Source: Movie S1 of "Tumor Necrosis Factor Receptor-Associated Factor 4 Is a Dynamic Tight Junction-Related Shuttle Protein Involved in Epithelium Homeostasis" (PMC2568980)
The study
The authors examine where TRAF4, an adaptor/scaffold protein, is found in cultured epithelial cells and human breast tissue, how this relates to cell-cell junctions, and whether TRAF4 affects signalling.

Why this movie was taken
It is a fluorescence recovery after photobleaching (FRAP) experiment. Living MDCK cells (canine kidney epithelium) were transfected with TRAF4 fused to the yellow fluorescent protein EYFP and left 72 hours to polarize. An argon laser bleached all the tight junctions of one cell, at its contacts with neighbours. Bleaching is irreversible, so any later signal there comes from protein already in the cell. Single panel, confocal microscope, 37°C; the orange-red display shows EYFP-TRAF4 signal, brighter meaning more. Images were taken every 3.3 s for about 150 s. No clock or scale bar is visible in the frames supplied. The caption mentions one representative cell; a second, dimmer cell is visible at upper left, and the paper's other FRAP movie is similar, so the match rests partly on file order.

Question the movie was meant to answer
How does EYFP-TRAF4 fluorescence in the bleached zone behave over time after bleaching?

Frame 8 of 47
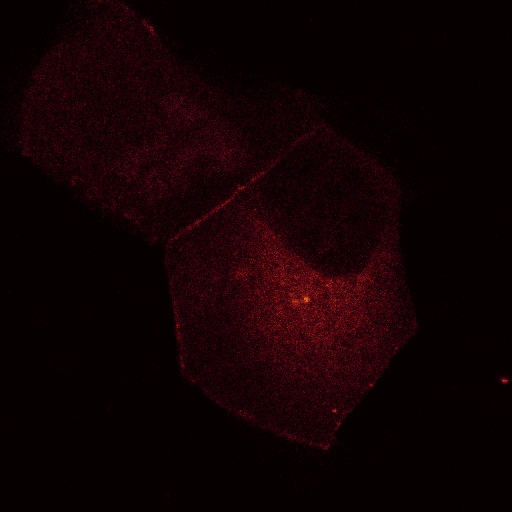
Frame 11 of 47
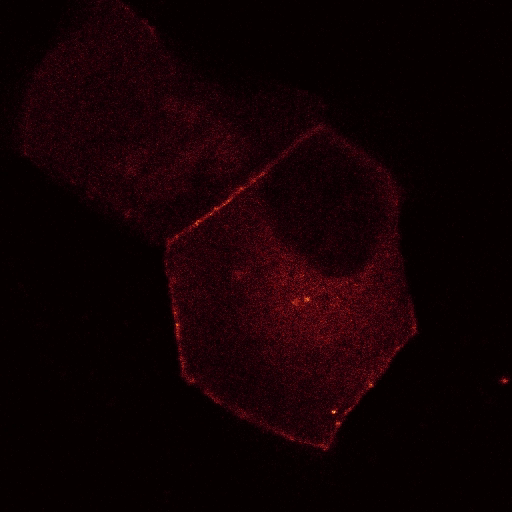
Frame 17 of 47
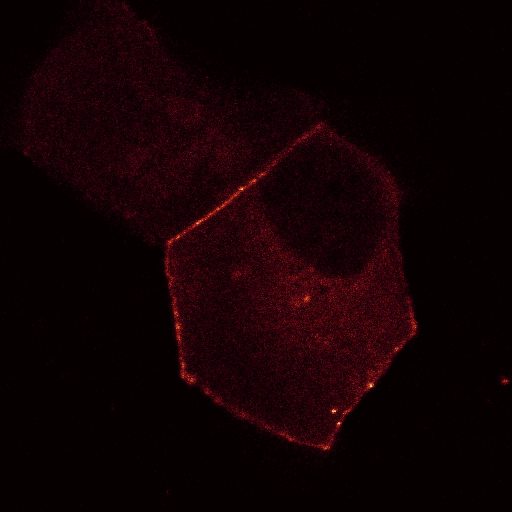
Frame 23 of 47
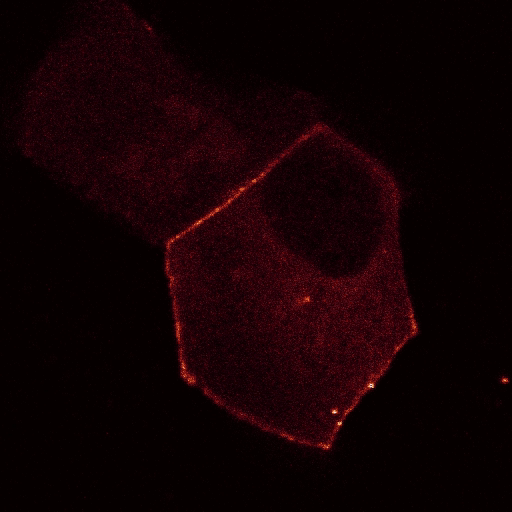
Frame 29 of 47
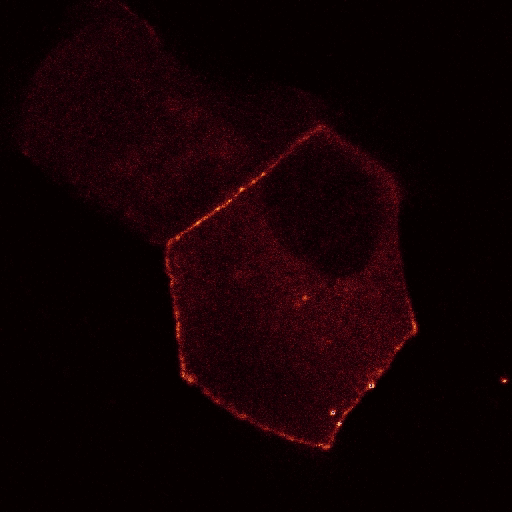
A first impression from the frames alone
The belt recovers to about half, but so does the cytoplasm: incomplete recovery may hide almost complete exchange. Frames: after bleaching in frames 5-7 the belt returns within seconds, then flattens below its starting level. The unbleached central pool dims over the same period, and by eye belt and cytoplasm end at similar shares of their starting signal. Established knowledge: bleaching the whole belt removes a large part of a finite pool, so a raw recovery curve underestimates the mobile fraction. Inference: junctional TRAF4 is mostly exchangeable, and an uncorrected plateau could be misread as a large immobile fraction.

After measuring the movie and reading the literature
Half-recovered junction glow reflects a half-bleached cell
In the one cell filmed, the bleached rim and the cell interior both settled near half of their starting glow because about half of the tagged protein in view had been bleached; most rim protein swapped with the interior, and the authors had already corrected their published curve for this loss.

What could not be tested comes first. This is one cell, seen through an unknown colour table; no raw data, second bleached cell or short-segment bleach was available, and Movie S2 decodes pixel-identical to S1. The exact immobile fraction therefore stays open.

A junction can look half-recovered because molecules are locked in place, or because too few fluorescent ones remain to refill it. The first reader suspected the second. In 1 of 1 cell the observation holds: the belt climbed from 0.06-0.09 of its starting signal to 0.44-0.55, cytoplasm sank to 0.53-0.58, and the whole cell ended at 0.51-0.57. About half of the in-plane signal had gone by frame 7, so no compartment could return to full brightness.

Bleached and unbleached molecules should behave alike, so full exchange predicts a belt/cytoplasm ratio of 1 (inference). The measured ratio is 0.81-1.00, still creeping upward. Subtracting cytoplasm beside the belt gives 0.70-1.03, which counts against near-complete exchange in three of five colour maps. Synthetic images exclude a half-immobile belt in every map but cannot separate 0% from 24% immobile. So junctional TRAF4 in this cell is mostly exchangeable, at least about 73%; 'almost complete' is allowed, not shown, and the published 24% immobile fraction fits equally well.

The source paper already holds the main point. Figure 7A shows this cell and an n=14 curve with a plateau near 80, t1/2 of 8.3 s and mobile fraction of 76%. Methods normalise to total cellular fluorescence, the correction requested; my equivalent ratio starts at the same low value. Figure 7B plots cytoplasm falling to about 50%. PMC4446327 states both the general pitfall and this remedy.

One qualification to the paper's wording is seen here. Cytoplasm just inside the belt was at 0.33-0.38 by frame 7, and 70-71% of the interior's net loss was present before the belt recovered. Dimming is thus not mainly a measure of molecules moving to the junction; direct bleaching and mixing are the likely cause, untested. The ring later gained more than the interior lost, so out-of-plane supply or EYFP dark-state return may contribute. The neighbour lost 13-15%, but a speck outside did not fade, so uniform imaging fade is unproven.

A weak lead remains: relative to nearby cytoplasm, belt recovery shows a step within one frame and then a phase of about 25 s, near the core's 22-24 s equilibration. The step is a single data point, and blur or photophysics could make it. Bleaching a short contact segment, with raw data, would settle both questions.

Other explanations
(1) A real immobile fraction near 24%, as published. For: net belt measure gives an exchangeable share of 0.73-0.83 in three of five maps; synthetic 24% immobile overlaps the data; published mean mobile fraction 76% (n=14). Against: two maps give 0.94-1.03; the ratio was still rising. Not excluded; about 50% likely that at least 15% is immobile in this cell.
(2) A half-immobile belt, the reading a raw plateau would invite. Excluded by the synthetic control. The authors did not make this error: Methods divide by total cellular fluorescence, and my equivalent ratio starts at 0.14-0.18, matching their plotted value near 0.15.
(3) Imaging fade alone. The neighbour lost 13-15%, far less than the 42-47% cytoplasmic loss, and the speck did not fade. A contributor at most.
(4) Cytoplasm dims because molecules move to the belt (the paper's wording). Partly possible, but 70-71% of the interior's net loss (73-76% after neighbour correction) was already present at frame 7, before belt recovery. After frame 7 the ring gains 0.14-0.15 of prebleach total while the interior loses 0.08-0.09. Direct bleaching and mixing of the interior, and out-of-plane supply or EYFP dark-state return, are inferred and untested.
(5) Colour mapping or saturation. Shifts the ratio by about 0.2, but does not create the common drop.

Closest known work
Nearest: PMC2568980 (source, opened): same cell, same total-loss correction, 76% mobile, cytoplasm to about 50%.
PMC4446327 (opened): says large bleach regions can make bleach loss look like an immobile fraction and that whole-image normalisation corrects it. Same principle; different molecule (CTxB).
PMC4601390 (opened, passages): dystrophin; compares membrane and cytoplasm drops to separate immobile, dynamic-bound and diffusing pools. Same logic; finds a stable pool.
PMC2627934 (opened, passages): paxillin/vinculin with cytoplasmic, attenuated-diffusion, exchanging and about 20% immobile pools; focal adhesions.
PMC3747223 (opened, passages): ZO-1-GFP about 11% mobile in epidermis; states ZO-1 turnover in MDCK is faster and more complete.
PMC3848981 (opened, passages): later TRAF4 paper cites the earlier FRAP; no new TRAF4 FRAP in the passages searched.
PMC3415426 (abstract only): fade during image capture.
Left as new: only a single-cell remark that most cytoplasmic loss precedes belt recovery.

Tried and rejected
Drift (at most 1.8 px, registered). Saturation as the cause (unsaturated pixels give ratio 0.85-0.98). Edge shared with the neighbour as a special source: it ends at 0.44-0.57, within the range of the other edges. Slower recovery on the two nucleus-side segments: seen in three of five maps only, so not claimed. Puncta near the belt recovered to 0.51-0.75, more than or similar to the belt; too few and bright to interpret. Repeat in S2: duplicate file. Exact lookup-table inversion: not recoverable from compressed colours.

